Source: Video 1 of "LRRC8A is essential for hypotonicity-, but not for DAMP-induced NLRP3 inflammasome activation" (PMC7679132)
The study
The authors use channel-blocking drugs and a macrophage-specific mouse knockout of LRRC8A, a subunit of the volume-regulated anion channel VRAC, to ask whether chloride channels take part in cell volume control and in activation of the NLRP3 inflammasome.

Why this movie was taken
It shows the wild-type side of a comparison with knockout cells, which are in a separate movie. The cells are primary bone-marrow-derived macrophages from wild-type littermate mice (floxed Lrrc8a, no Cre). Single panel, phase contrast, no fluorescent marker; brightness is optical contrast and does not report a molecule. Cells were kept in isotonic buffer (340 mOsm/kg) for 5 min, then the buffer was diluted to 117 mOsm/kg (hypotonic) for the rest of the recording. One image per minute; the printed clock runs from 0 to 29 min. It is not stated whether 0 min is the start of the isotonic period or the dilution, though the caption suggests the isotonic period may be included. Scale bar 20 µm.

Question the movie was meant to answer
Does the size or appearance of wild-type macrophages change when the medium is made hypotonic, and if so, when and how over the recording?

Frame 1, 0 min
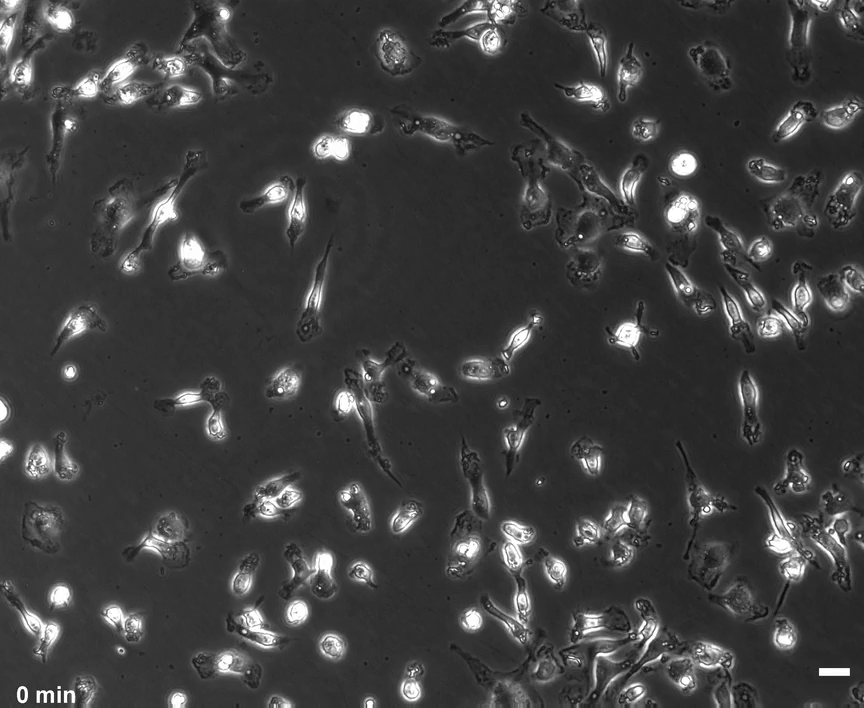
These are bone-marrow-derived macrophages, adherent phagocytes whose plasma membrane is highly permeable to water, so cell volume follows the osmotic balance across it. The coming dilution from 340 to 117 mOsm/kg cuts external osmolarity about threefold, and water should enter within seconds to minutes, drawing on membrane held in folds and ruffles. In many cell types, swelling then opens VRAC, whose essential subunit is LRRC8A. Chloride and small organic osmolytes leave through it, potassium leaves through its own channels, and water follows, which shrinks the cell back (regulatory volume decrease). Mouse microglia, close relatives of these cells, need LRRC8A for this recovery (PMC9304177). These wild-type cells have LRRC8A, so the movie tests whether they swell and then recover. The ion loss also matters because potassium efflux is a known NLRP3 trigger, and chloride efflux has been proposed as another.

The macrophages now look unswollen, probably still in isotonic buffer, although the clock's zero is not defined. Many are polarised, with a thick, phase-bright body around the nucleus, thin tails and dark, ruffled lamellae at their ends; others lie flat and spread with irregular, folded margins. This shape needs an intact actin cortex and adhesions, and the folds offer spare membrane. A minority are round and very bright, which shows that they are thick and little spread; brightness alone does not say whether they are healthy, freshly settled or dying.

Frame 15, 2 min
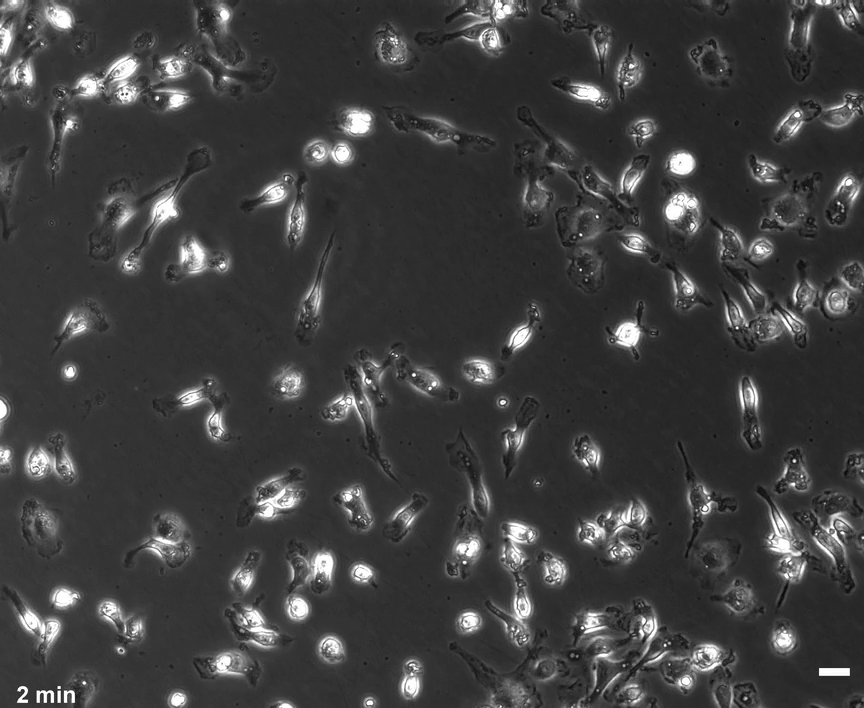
The macrophages are still remodelling their actin-rich edges at a near-constant volume, with no sign of a shared osmotic swelling. Over two minutes the ruffled ends of polarised cells change shape and some advance or broaden, while their cell bodies stay slender and their tails thin. A threefold dilution should make nearly all the cells plump up together within this time, so they are probably still in isotonic buffer, and this is their ordinary motility, driven by actin assembly and adhesion turnover.

A few thick, phase-bright cells lose brightness as their bodies thin and lamellae become visible beside them, which fits cells flattening onto the substrate; a small focus change could add to this. Two touching round cells also move apart; they might be recent daughters, but no division was seen.

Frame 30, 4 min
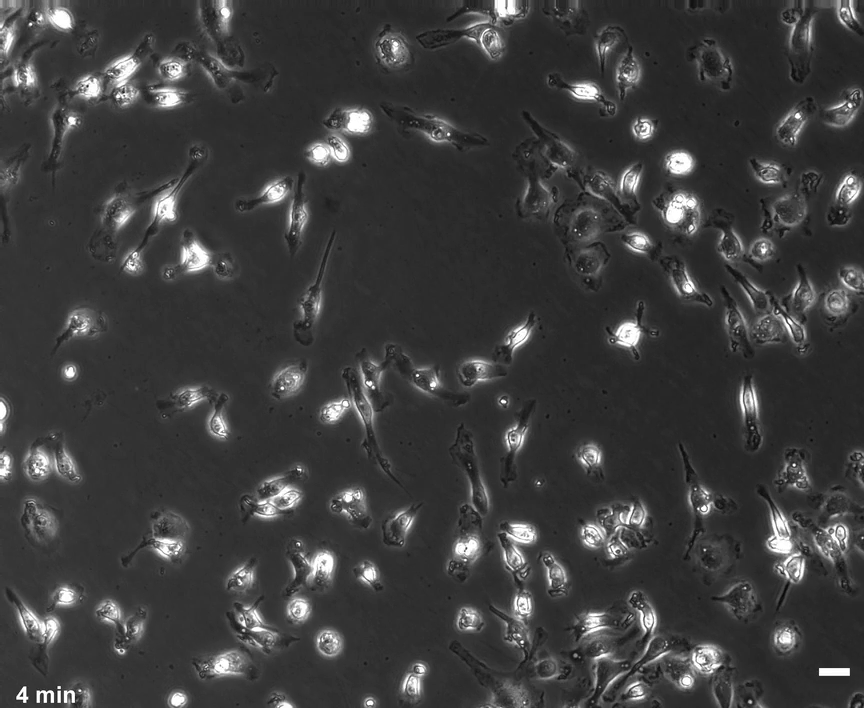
The macrophages are still crawling and repolarising without a shared gain in volume, so the threefold dilution has probably not reached them. Their bodies stay slender, their tails thin and their margins folded, which suggests that the spare membrane has not been drawn out by swelling. If the clock began with the 5 min isotonic period, the dilution is due about now.

The changes differ from cell to cell, as expected of local actin assembly and contraction rather than a common osmotic force. One elongated macrophage narrows its broad lamella into a strip while its opposite end widens. A neighbour draws one blunt end into a tapered tail as its other end broadens, probably by rear contraction. Several compact, bright cells dim and extend dark lamellae, continuing to spread.

The two round cells that had separated are close again, one now elongated against the other, so their parting was transient and gives little support for recent division.

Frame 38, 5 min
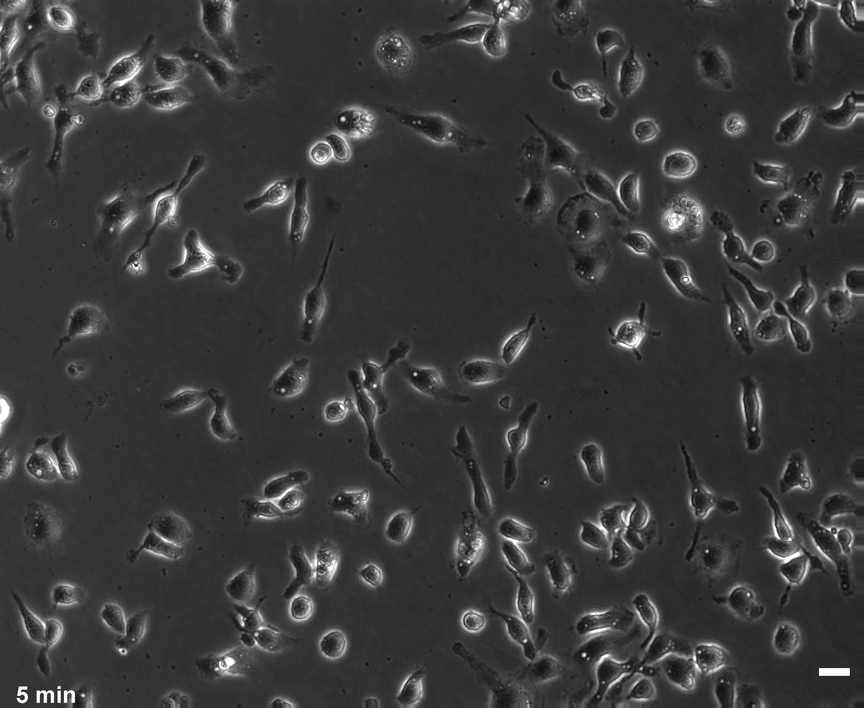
The macrophages are now swelling: nearly all change together within one minute, as expected if the dilution has arrived and water is entering down the osmotic gradient. This timing indicates that the clock includes the 5 min isotonic period.

Across the field, cell bodies lose their strong phase brightness and become smooth, plump and evenly grey. Entering water probably dilutes the cytoplasm and brings its refractive index closer to that of the medium; a focus shift on adding buffer could contribute, but would not by itself fill out the cells. Folded, ruffled margins become smooth, rounded outlines, most clearly in the clustered cells, suggesting that spare membrane is being drawn out to cover the added volume. Ruffling may also be halting as the cortex is stretched.

Many tails and side arms persist, so adhesions largely hold and bodies swell between anchored ends. A few cells stay bright or granular. No shrinkage is visible yet, so this frame says nothing about VRAC-dependent recovery.

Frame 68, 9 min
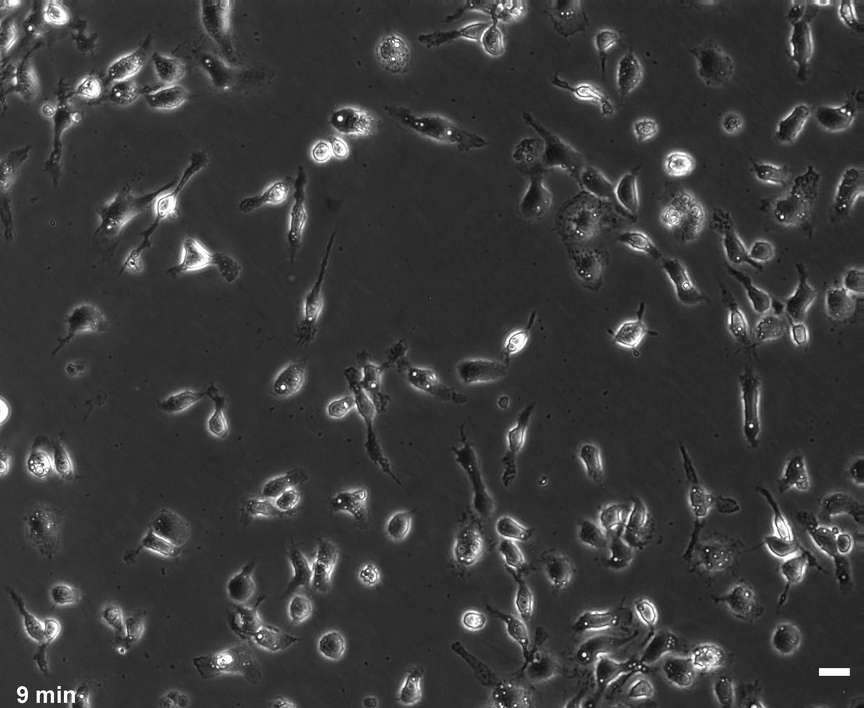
The macrophages are now reversing their swelling while presumably still in dilute buffer, which fits regulatory volume decrease. From about 7 min, many plump, grey bodies narrow and regain phase brightness, and several round cells become smaller and brighter, as expected if water is leaving and the cytoplasm is concentrating again. Swelling therefore peaked early, around 5 to 6 min, and recovery is slower and uneven, with some cells still broad and grey. In these LRRC8A-positive cells, chloride and organic osmolyte exit through VRAC, with potassium leaving in parallel, probably drives the water loss, but this movie alone cannot identify the channel.

Smooth margins become folded and frilled again, especially at the ends of elongated cells, probably because falling volume frees membrane and actin ruffling resumes. Tails and arms stay in place, so the cells recover while attached. Bright round inclusions stand out in some bodies; they may be vacuoles that hold water or recovered membrane, though focus could make them more visible.

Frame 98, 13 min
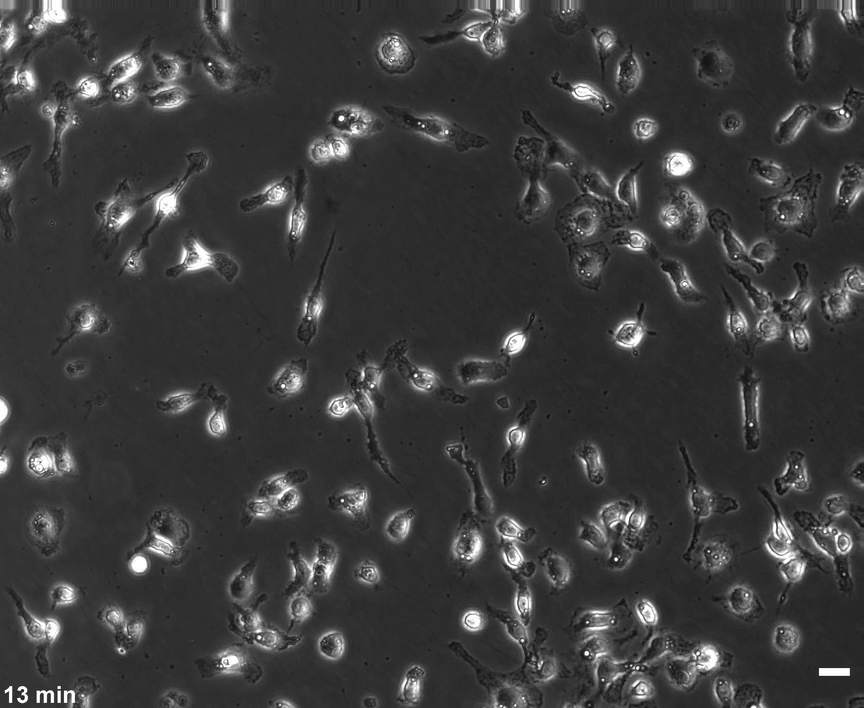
The macrophages continue to recover volume gradually, with no second swelling. If the buffer is still dilute, they must be doing so by losing solute: a cell that simply swelled to osmotic balance would stay large. VRAC-mediated chloride and organic osmolyte efflux, alongside potassium, remains the likely route.

Across most of the field, grey, plump bodies shrink to a brighter centre around the nucleus, and dark, frilled margins reappear around them. Broad, granular cells show this clearly: their hazy outlines sharpen into scalloped lamellae, and the flat cell beside a bar-shaped neighbour regains a folded edge. Actin-driven ruffling is probably resuming as cortical tension falls, but cells hardly change position, so they are rebuilding edges more than migrating. Recovery is still uneven, with a few cells remaining rounded or smooth-edged.

Bright inclusions persist in several bodies, so they are not just a brief product of peak swelling. A very bright, round cell drifts down from the fluid and lands beside the flat cell; it was probably already detached, so it is not evidence of local rounding or death.

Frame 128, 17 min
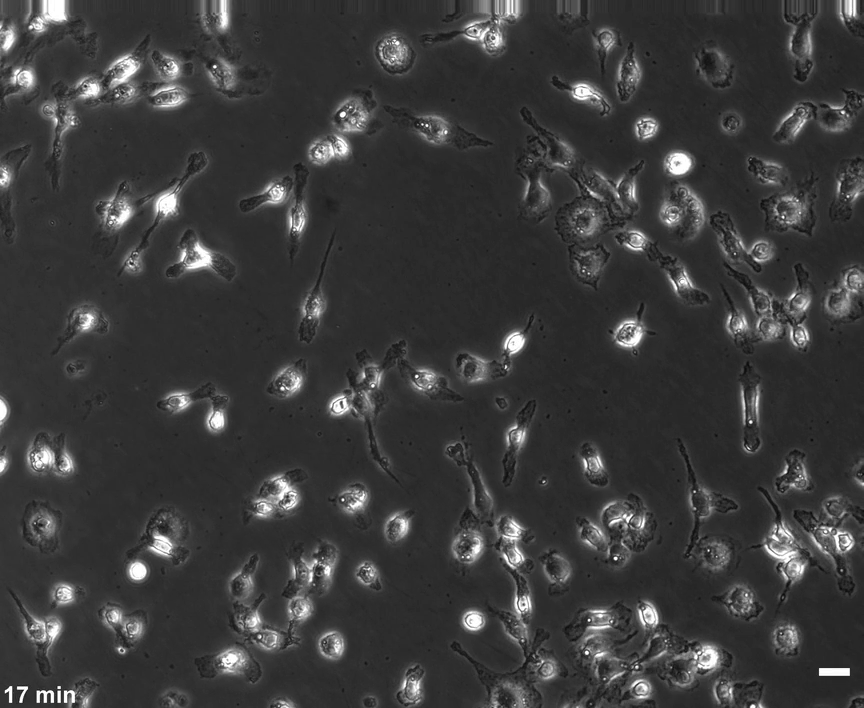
The macrophages are now in the late, slow part of volume recovery, and the remaining change is mostly in their edges. Many bodies become slightly more compact and brighter around the nucleus, which fits continued net loss of solute and water, but the step is much smaller than between 5 and 9 min. VRAC activity would be expected to fall as swelling subsides, though the movie does not measure it.

Actin-driven ruffling appears to be returning more fully. The blunt, smooth cell touching a bright spindle-shaped neighbour gains a frilled margin, a clustered group extends a scalloped lamella, and one narrow-ended cell broadens. Cell positions hardly change, so protrusion has resumed ahead of net migration.

Several bright inclusions fade or shrink while others persist. Some may be vacuoles losing fluid or membrane being recycled, although slight focus changes could contribute. The landed round cell stays round and does not spread, consistent with poor viability.

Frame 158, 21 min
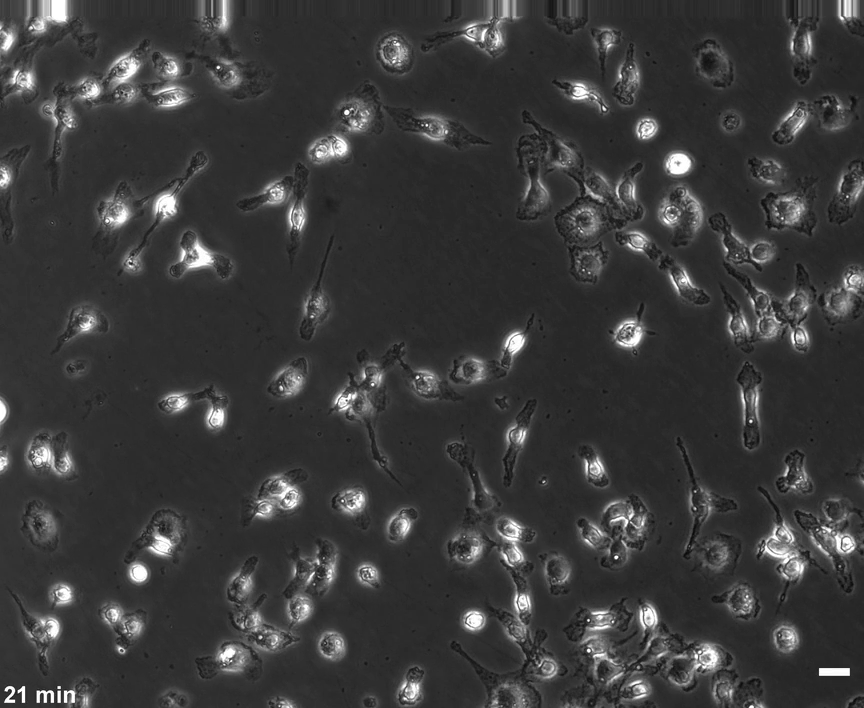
The macrophages are now holding a nearly steady volume, and most visible change is local edge remodelling. Their bodies neither swell again nor shrink together, so water flux is probably close to balanced. If the buffer is still dilute, this implies a lower internal solute content, with less chloride and potassium than at the start. VRAC efflux has probably slowed, but phase contrast cannot show ion levels or whether volume is fully restored.

Actin-driven repolarisation is visible in individual cells. The bar-shaped cell beside the flat macrophage draws in one lamella while its opposite arm lengthens, mostly by 19 min. In the central cluster, a compact bright cell dims and forms a spiky, spread margin between 19 and 21 min, and other cells extend or broaden dark lamellae. These opposite, cell-specific changes are like the motility seen before dilution in kind, but not in pace: the cells change less than half as much per minute as they did from 0 to 4 min, and bodies barely migrate. The actin and adhesion cycle therefore runs slowly although the folds are back, perhaps because the cells now have dilute cytoplasm or medium. Some bright inclusions persist, so clearance of these compartments, if it is occurring, is incomplete.

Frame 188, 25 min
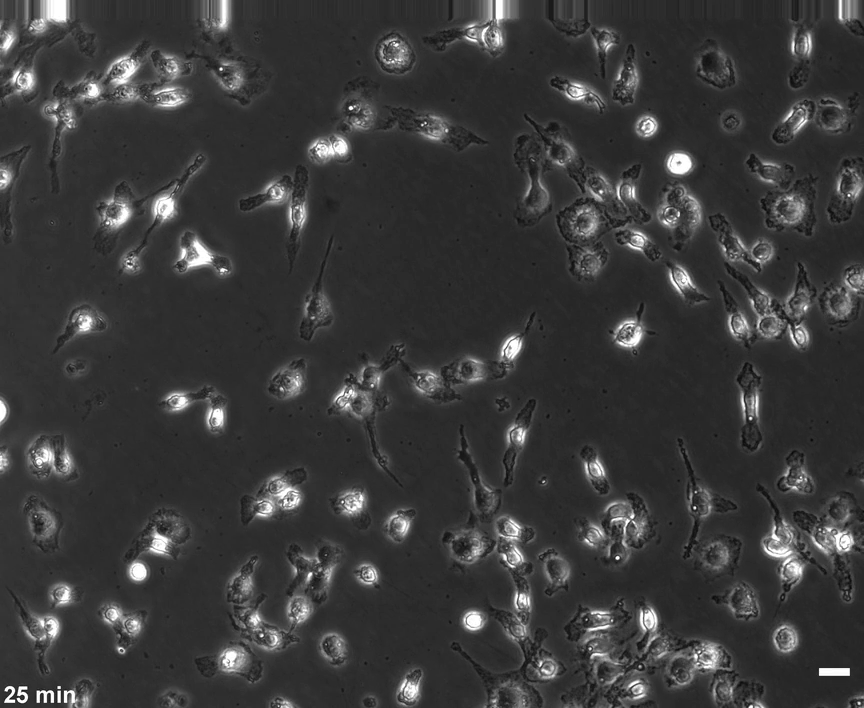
The macrophages are holding the volume they have recovered, with no second swelling or shared shrinkage after about 20 min of presumed dilution. Solute and water fluxes therefore look nearly balanced, and visible activity is mostly actin-driven reshaping of single cells.

Two elongated cells that touched end to end separate by 22 to 23 min, and the lower one then draws its broad lamella into a point. Below the central cluster, another macrophage gradually narrows a blunt lamella into a thin tail, and the three-armed cell pulls in its broad ends, probably by actomyosin contraction. A small granular cell instead elongates. These uncoordinated changes argue against a common osmotic force, and bodies still shift little.

One rounded cell beside an elongated neighbour fluctuates instead of settling. It had become compact and bright by 19 min, is broad and grey at 22 min, turns compact and bright again at 24 min and is dimmer at 25 min. Since it reverses within minutes, this is probably repeated rounding and spreading, though swings in its own volume cannot be excluded; it is not a single late recovery. Some inclusions remain.

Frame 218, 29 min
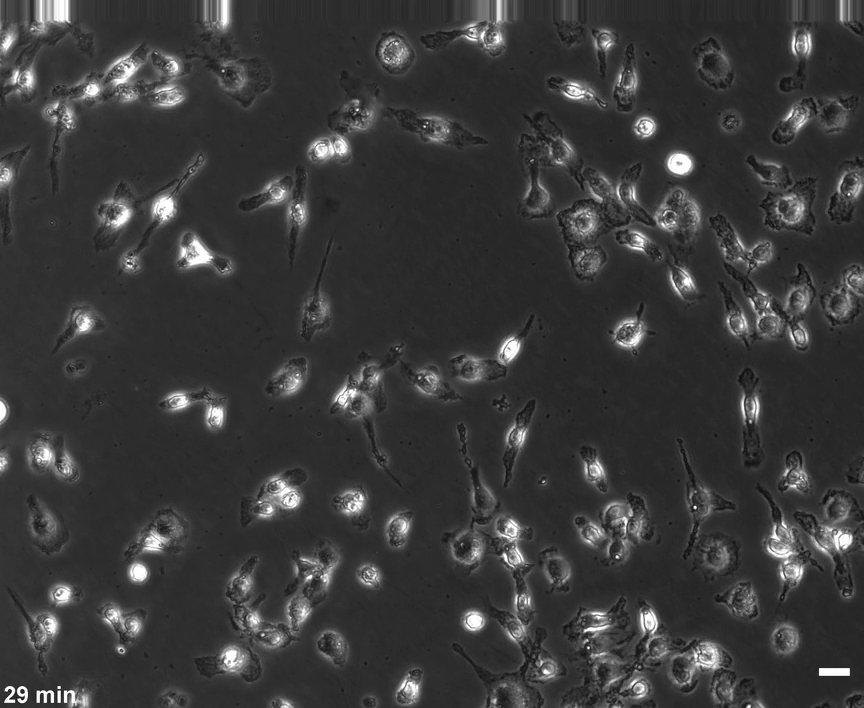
The macrophages end the recording at a nearly steady volume, about 24 min after the inferred dilution, and keep reshaping individually. No shared swelling or shrinkage returns, so solute and water fluxes probably remain balanced. Their bodies are still less phase-bright than before dilution, so recovery may be incomplete, though flattening of the cells would also dim them.

Actin-driven repolarisation continues. The flat cell at the left edge narrows into an elongated body with a tapered end, the long vertical spindle extends its lower lamella, and one tailed cell in the upper cluster broadens its end into a frilled lamella. Two cells joined end to end lose contact as one spreads its lamella elsewhere. The bar-shaped cell beside the flat macrophage dims, as does a rounded cell in the lower cluster; both are probably flattening, though focus could contribute.

Overall, these wild-type cells swelled abruptly at 5 min and recovered much of their compact, bright form over about 10 min, with ruffles returning as they shrank. This fits regulatory volume decrease. In the companion recording of knockout cells, swelling comes in the same minute but most bodies stay plump and grey to 29 min, which supports LRRC8A-containing VRAC as the main route. Inflammasome activation is not visible here.

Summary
Macrophage membranes pass water readily, so cell volume follows the osmotic balance. From 0 to 4 min these wild-type cells crawled and reshaped individually, with slender bodies and folded margins. At 5 min nearly all swelled together: bodies became plump, smooth and grey, as expected when dilution drives water in, dilutes the cytoplasm and draws out spare membrane. Swelling peaked at about 5 to 6 min. From about 7 min, bodies narrowed and brightened and margins refolded, at a fairly even pace until about 13 min, levelling off by about 15 min. If the buffer stayed dilute, this is regulatory volume decrease: the cells must have lost solute, probably chloride and organic osmolytes through VRAC with parallel potassium exit, and water followed. Knockout cells in the companion movie swell in the same minute, but most stay plump and grey to the end, so this recovery largely depends on LRRC8A, as in mouse microglia (PMC9304177). Tails and arms mostly stayed anchored throughout. From about 17 to 29 min volume was nearly steady, while actin-driven repolarisation continued cell by cell, more slowly than before dilution. Ion fluxes and inflammasome activation were not visible.

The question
Yes: wild-type macrophages change size and appearance, and the change is largely transient. The movie answers this clearly for timing and direction, but only partly for amount. The 4 and 5 min frames show abrupt, shared swelling and loss of folds; 7 to 9 min show recovery beginning; 13 min shows most bodies compact and ruffled again; 21 and 29 min show no second swelling. The very bright share of the field, a rough sign of compact bodies, falls from 2.2% at 4 min to 0.5% at 5 min, returns to 1.5% by 15 min and is 1.3% at 29 min; in the knockout movie it falls from 2.4% to 0.6% and is still 0.5% at 29 min. Recovery is uneven and, by this sign, incomplete. The dilution time is inferred from the response. Phase contrast gives outline and brightness, not volume: cell outlines did not measurably widen at 5 min, so the added volume was probably mostly height, or was masked by loss of lamellae and halo. Each genotype is judged here from one movie.

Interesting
1. Ruffles return but motility does not. Cells rebuild frilled margins by 13 min, yet late in the movie they change less than half as much per minute as before dilution, and bodies barely move. Knockout cells slow by a similar fraction without recovering volume, so the slowing is probably not explained by volume recovery or by VRAC. In several other cell types VRAC is dispensable for migration (PMC6600467). Low ionic strength or altered cortical tension might impair adhesion turnover. Fairly sure of the observation, unsure of the cause. Test: track cells with an actin reporter, including an isotonic control and a low-salt buffer kept isotonic with mannitol.

2. Small bright inclusions increase by about half during early recovery, from about 90 in the field at 4 to 5 min to nearly 140 at 7 to 10 min, then fall to about 70 by the end. Some were present before dilution. They could be vacuoles holding water or retrieved membrane that are later cleared, although dimming of the bodies also makes older inclusions easier to see. Low confidence in their identity. Test: fluorescent dextran and a membrane dye, with confocal z-stacks.

3. Cells differ in how they recover. Some regain compact bodies by 9 min and others only by about 17 min, and one rounded cell turns bright by 19 min, grey at 22 min and bright again at 24 min. The differences in pace could reflect channel abundance or spare membrane; the fluctuating cell may be rounding and spreading again, or cycling in volume. Moderately sure of the variation. Test: single-cell volume imaging with a viability dye, then LRRC8A staining of the same cells.

